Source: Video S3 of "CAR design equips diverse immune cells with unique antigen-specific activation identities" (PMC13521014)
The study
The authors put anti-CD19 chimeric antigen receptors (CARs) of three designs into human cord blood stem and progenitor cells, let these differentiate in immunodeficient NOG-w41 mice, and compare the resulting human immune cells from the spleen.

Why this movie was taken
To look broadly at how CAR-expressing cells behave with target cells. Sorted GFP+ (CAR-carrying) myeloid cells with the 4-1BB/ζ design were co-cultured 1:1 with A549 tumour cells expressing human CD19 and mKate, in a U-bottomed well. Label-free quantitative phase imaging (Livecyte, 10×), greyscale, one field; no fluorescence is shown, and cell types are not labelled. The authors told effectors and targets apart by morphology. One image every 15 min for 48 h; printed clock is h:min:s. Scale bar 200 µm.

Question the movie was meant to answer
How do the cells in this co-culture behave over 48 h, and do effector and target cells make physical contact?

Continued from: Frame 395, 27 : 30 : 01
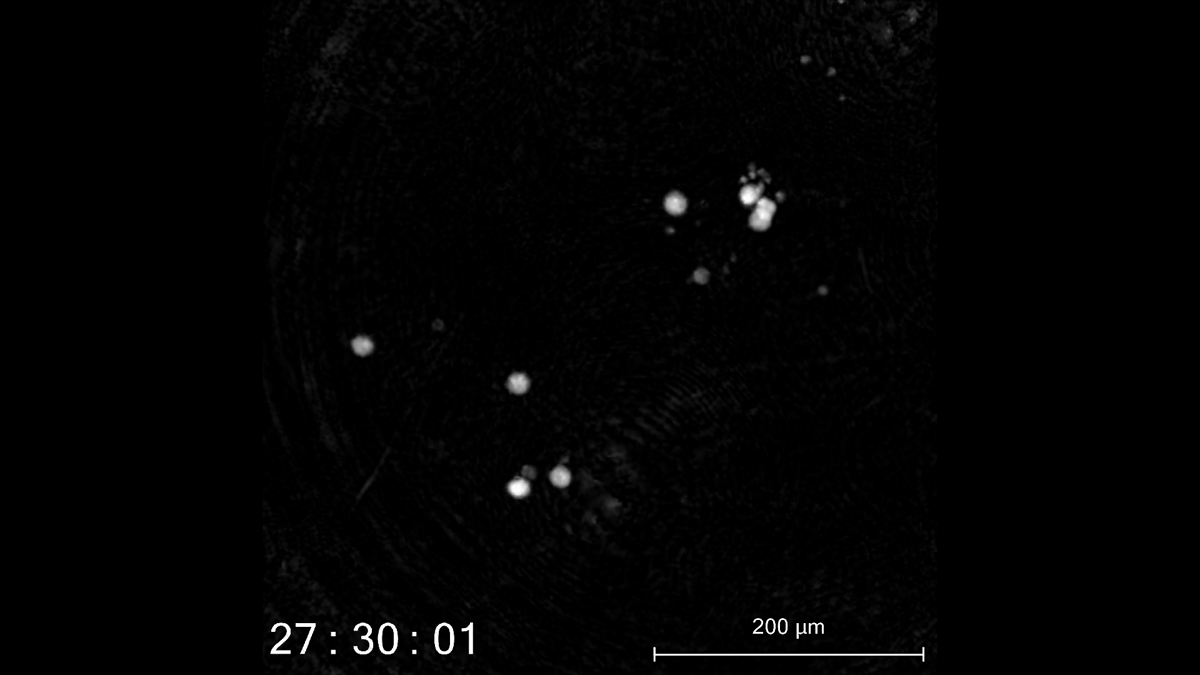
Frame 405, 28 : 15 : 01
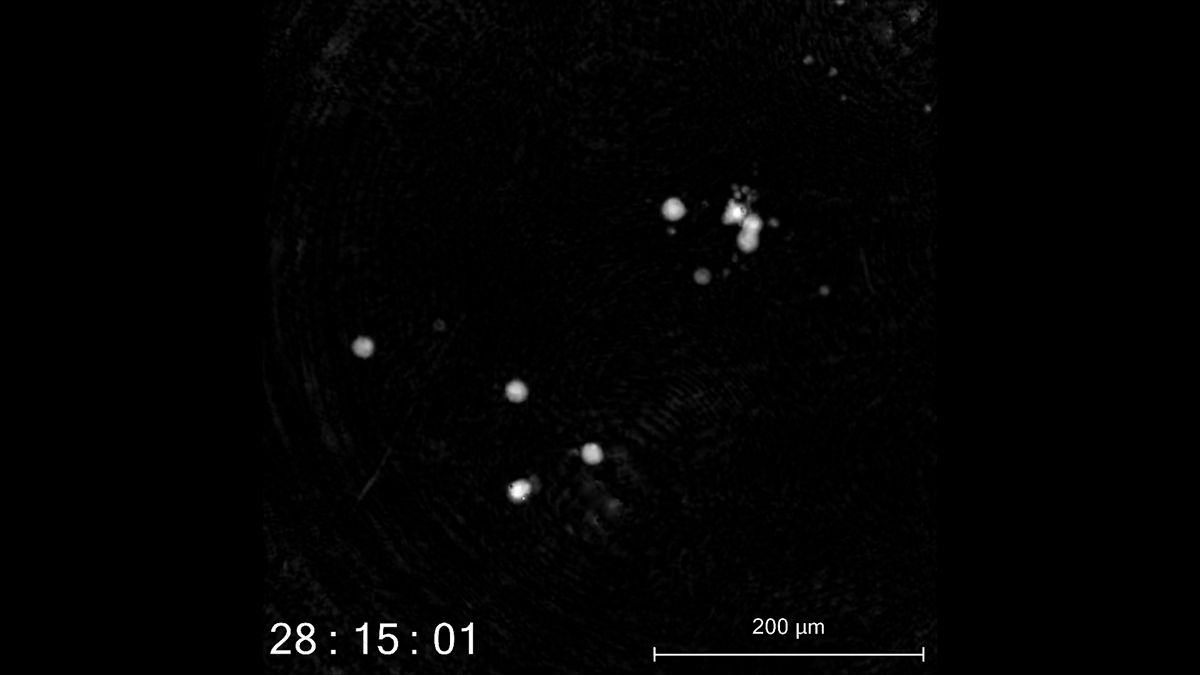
The A549 targets are still carried around more than attacked, and no new death begins. The damaged core, its fragments and the joined pair shift about 15 µm as one with little further turning, which strengthens the view that they are stuck together. The core becomes angular by 28:00, while both attached cells stay smooth despite intimate contact with it. Dying neighbours are therefore not quickly lethal here.

The surviving sister of the older daughter pair slides past a small body between 27:45 and 28:00, covering roughly 20 µm, and comes to rest on its other side. The body itself hardly moves, so it is not towed along and shows no tether. It has stayed near this spot since the other sister broke up there, so it is probably one of that cell's fragments and not an effector. The passing target remains smooth.

The dim body beside the recently divided pair spreads into a faint smear at the pair's edge by 28:15, probably the end of a remnant losing its contents, though overlap could hide part of it. The dark specks in that pair and in the core are probably phase errors in very thick material, not vacuoles or lytic holes. No engulfment is visible.

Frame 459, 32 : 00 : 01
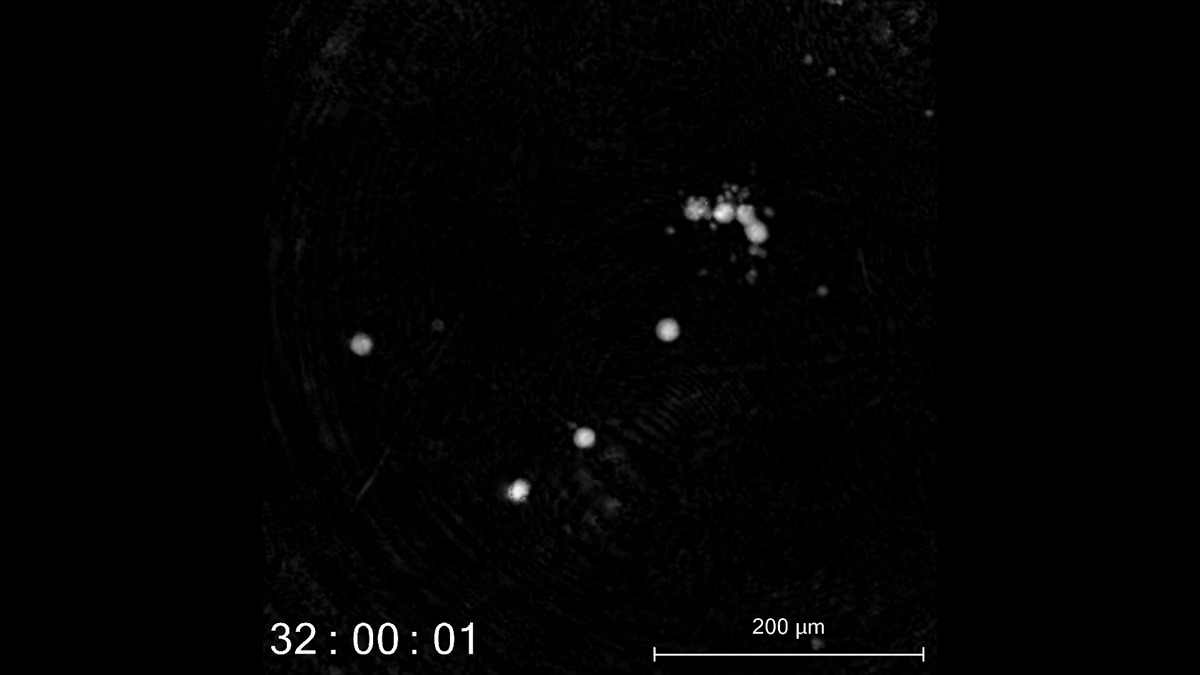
Another A549 target breaks up, probably by apoptosis, before it touches anything large. The cluster target that had survived hours of contact is smooth at 31:15. By 31:30 it is mottled while still clear of the other cluster cells by roughly 20 µm, and by 32:00 it is a knot of small lobes lying against them. So break-up preceded this contact. The nearest small body, fixed for many hours, stays about 10 µm from its edge, and no effector visibly touches it. Earlier contact could have killed it with a delay, and anoikis or a soluble factor remains open.

The damaged core becomes compact, bright and rounder from 30:15, so it may have survived its blebbing; the attached pair remains intact. A pale round remnant below it, about 13 µm wide, collapses between 29:45 and 30:00. A ragged 9 µm body with about a third of its phase signal then lies some 20 µm away, so it has probably ruptured and shifted.

A lone target travels about 120 µm while staying round, fast at first and slowing after 30:15, consistent with rolling. The older sister rests smooth beside the small fixed body. The divided pair briefly separates into two bodies at 29:15, confirming stacked daughters. No engulfment is visible.

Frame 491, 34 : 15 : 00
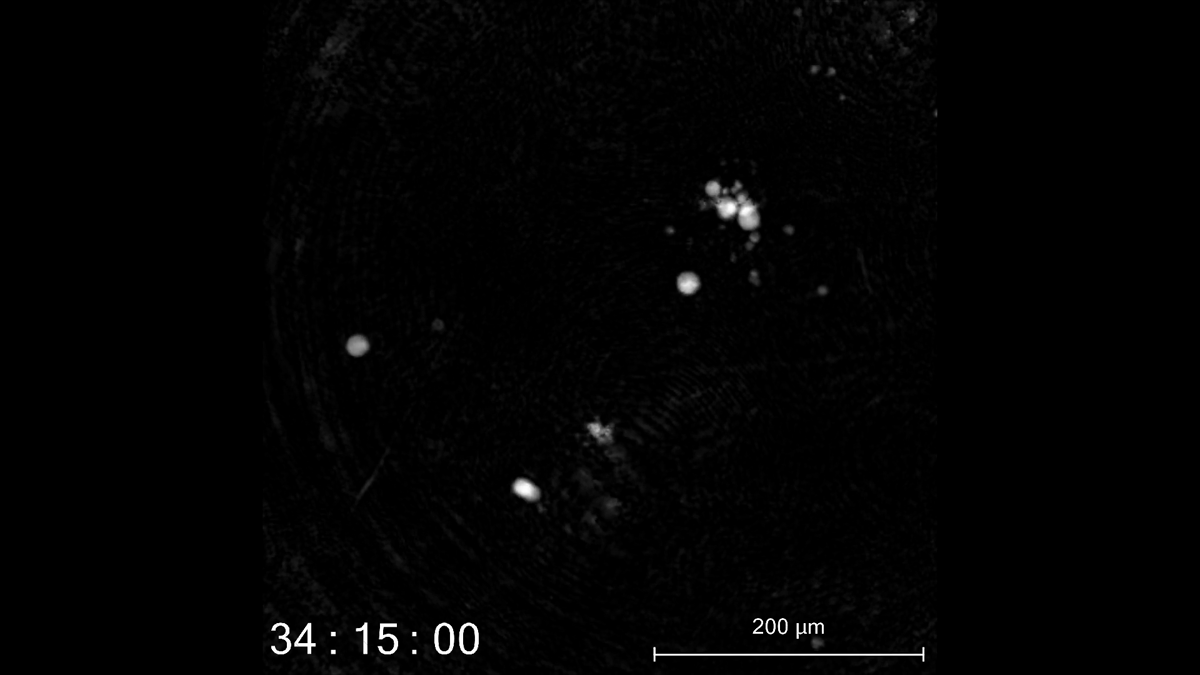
Two A549 targets at separate sites now collapse almost together, probably by apoptosis. The surviving older sister is smooth at 32:30, gains a blunt bump at 32:45 and is compact at 33:00. By 33:15 it is ragged and dimmer. Its phase signal is down by roughly 40% by 33:30, then declines more slowly, suggesting early membrane leakage after fragmentation. It had rested for hours beside a small fixed body that was probably a fragment of its dead sister, and it moved off that body by 32:15, so this death is weak evidence for CAR-triggered killing.

In the cluster, one member of the joined pair is smooth at 32:45, shrunken and knobbly at 33:00, and about half its former width by 33:15, while its partner stays round. No effector visibly approaches either cell first, so the near-coincidence points to a shared stress or soluble signal as much as to contact.

The cluster's lobed knot swings around its neighbours, leaving a compact 12 µm body among fragments by 33:00. The lone target jumps about 35 µm in 15 min, then nearly stops; the doomed sister shifts in a similar direction, supporting passive drift. The divided pair elongates yet stays intact. No engulfment is visible.

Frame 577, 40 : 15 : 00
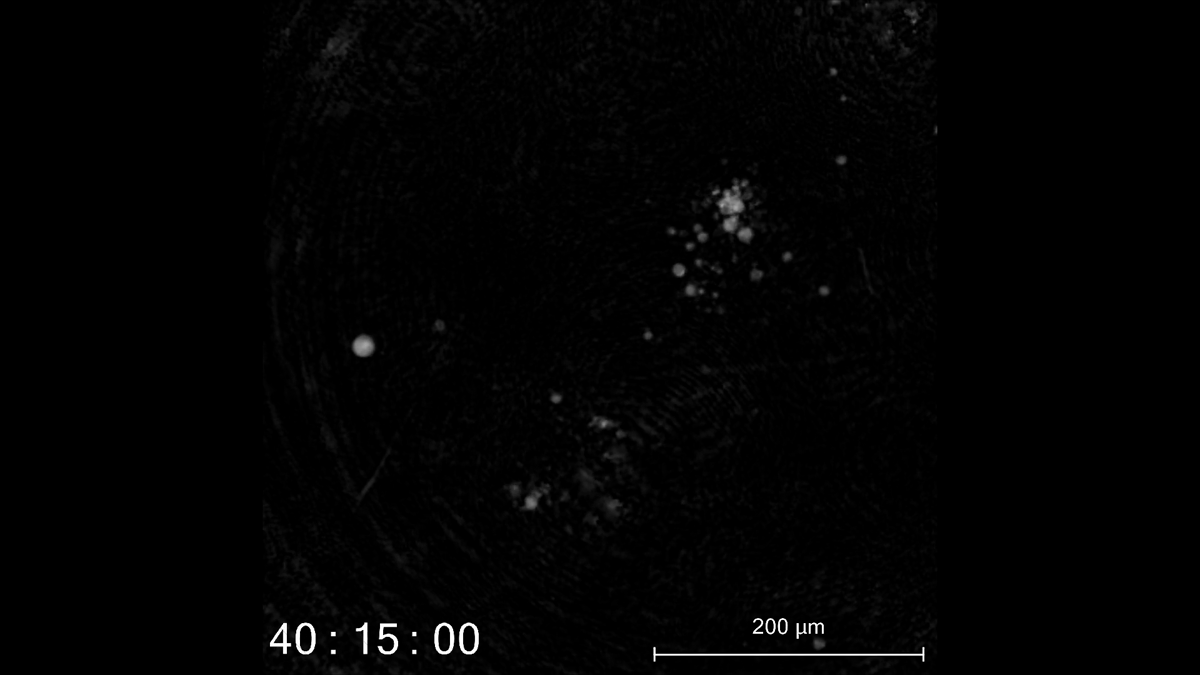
Nearly all the remaining A549 targets now break down, probably by apoptosis followed by loss of contents. The lone target is smooth at 34:30 with no visible effector touching it. By 34:45 it is lobed, its phase signal falls by roughly a quarter within 45 min, and it scatters into small bodies over the next three hours. The divided pair develops a knobbly end at 34:30 and is ragged by 35:30, compact at 37:15 and broken up by 38:00. The last smooth member of the cluster's joined pair turns lobed by 35:15, having touched its collapsed partner for two hours, and loses most of its thick material by 38:15. Collapse at three places within an hour points to a shared stress or soluble factor more than to separate attacks.

The isolated target stays round, with no small cell touching it. That fits contact-dependent CAR killing or a local factor, but one survivor is weak evidence, and the lone target's death points to soluble factors, anoikis or an unseen earlier contact. Round bodies of about 8–10 µm among the remains could be effectors or large apoptotic bodies. Small bodies newly lie between the two death sites, perhaps motile myeloid cells or drifting debris; no engulfment is visible.

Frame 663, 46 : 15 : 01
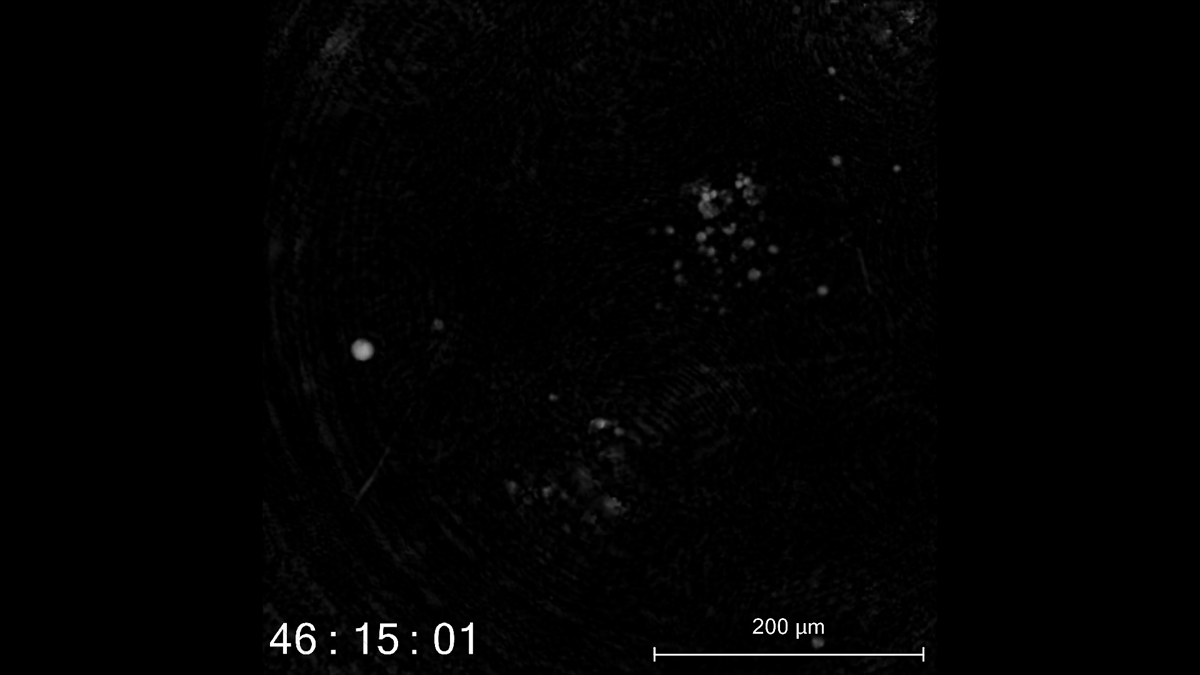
The dead A549 material is now coming apart, probably by secondary necrosis rather than efferocytosis. In the cluster, a round body about 10–12 µm wide dims, swelling only slightly, and collapses between 42:15 and 42:30 to a small remnant with about a third of its phase signal. Another, pale and roughly 13–15 µm wide, fades away by 45:00. At the other death site, a compact remnant grows from about 9 to 11 µm while dimming, then is lost at 44:45. Swelling before loss fits water entry and membrane rupture. A third cluster body collapses at 43:45 without visible swelling, so unseen uptake cannot be excluded for such losses. These bodies could be apoptotic fragments or dying effectors.

Whether any myeloid-sized cell is still alive is unclear. One small body wanders out from the cluster edge and back, at about 8 µm per 15 min on average. Brownian motion of an unattached particle this size would give as much, so this need not be crawling. A nearby myeloid-sized body that lost half its phase signal near 11:00 has not moved or changed since, as expected of a corpse.

The isolated target stays round and optically thick with no effector touching it, so the link between contact and death remains suggestive only.

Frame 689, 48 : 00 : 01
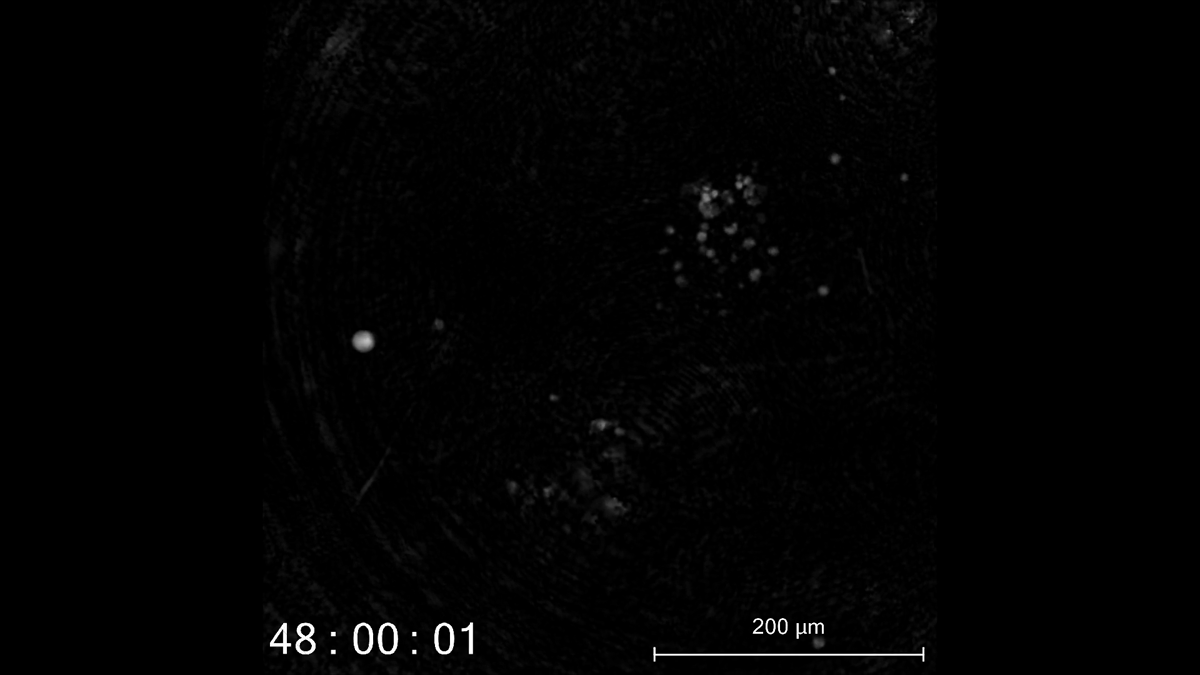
The co-culture ends in a quiet state: no further death, division or engulfment is visible. The remains of the A549 targets at the lower death site hardly move, so they are probably stuck down, and most bodies in the upper cluster hold their places without visible clearance.

The surviving isolated target stays smooth, round and about 17 µm wide, and shifts only slightly without spreading. It looks intact, with no effector touching it. Its phase signal has not grown in the day since it became a single cell and is about 10% lower, so it is not visibly gaining mass toward another division; intact need not mean healthy.

One body of roughly 5–6 µm beyond the cluster wanders back and forth in small steps while a neighbour stays fixed. An unattached particle this small could diffuse that far in 15–30 min, so crawling is not shown.

Over 48 h, small bodies, probably including effectors, did touch targets, often after passive transport. Some deaths followed contact, others had none visible, so the film supports contact but does not establish CAR-dependent killing.

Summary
CAR-bearing myeloid cells must touch a CD19-displaying A549 cell to trigger their receptor; in other work a ζ-chain CAR drives phagocytosis in macrophages, probably through Syk (PMC6008046). Here the probable A549 cells stay round and unspread, unlike many in the matching T-cell film. They start apart from the few smaller, myeloid-sized bodies (00:00). Some targets divide (03:30, 07:30 and 19:00–19:15), so they are alive and cycling. Small bodies, then targets from 07:45, converge on one region, apparently mostly by rolling or drift, and small bodies abut a target from 10:15. That target turns ragged at 11:30. Several targets become lobed between 13:30 and 17:30, probably by apoptosis, and some remains then swell, fade and rupture, consistent with secondary necrosis. Others stay smooth for hours beside small bodies or dying neighbours. More break up at 31:30 and 33:00–33:15, and nearly all the rest between 34:30 and 38:15. At 48:00 one isolated round target remains among scattered bodies and debris. No engulfment is visible.

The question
The movie answers partly. Over 48 h, probable tumour cells stay round, divide, roll into clusters and mostly die; small bodies gather and a few change shape, but active crawling is not established. Apparent effector–target contact is likely: separate small bodies reach one target from 10:15, three abut it by 11:00, and it is smooth until 11:15 and ragged by 11:30. Identity limits this, because there is no label, fragments resemble effectors, and overlap can mimic contact. The bodies that later sit beside the divided pair and the older sister are probably remnants of dead cells. Contact does not predict outcome: one target stays smooth for hours beside a fixed small body, while the lone target at 34:30 dies without a visible attacker. CAR-dependent killing is not shown, since there is no CAR-negative or CD19-negative control here.

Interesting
First, targets at separate sites break down almost together, at 16:45–17:30, at 33:00–33:15 and again at 34:30–35:15. A soluble factor such as TNF or a shared stress could explain this; confidence is low to moderate, with few cells. Transwell co-culture, TNF blockade and A549-only wells would test it.

Second, the isolated site probably loses one of its two daughters: a body leaves and bursts at 22:15–22:45, and about 60% of the earlier phase signal remains. The survivor turns knobbly near 25:00–26:30, largely recovers its round shape, and then neither grows nor divides to 48:00. I am fairly sure of the mass loss, less sure that the departing body was a daughter. A nuclear marker and a membrane-integrity dye would tell.

Third, debris persists at 48:00. The myeloid cells may be too few, dead, or not phagocytic, or CD47 may restrain the survivors. Death is plausible: one myeloid-sized cell that had been changing shape loses half its phase signal by 11:00 and then barely moves. Confidence that visible clearance is poor is moderate, because some bodies vanish between frames. Imaging GFP with mKate, a viability dye and a pH-sensitive dye, with and without CD47 blockade, would show uptake.

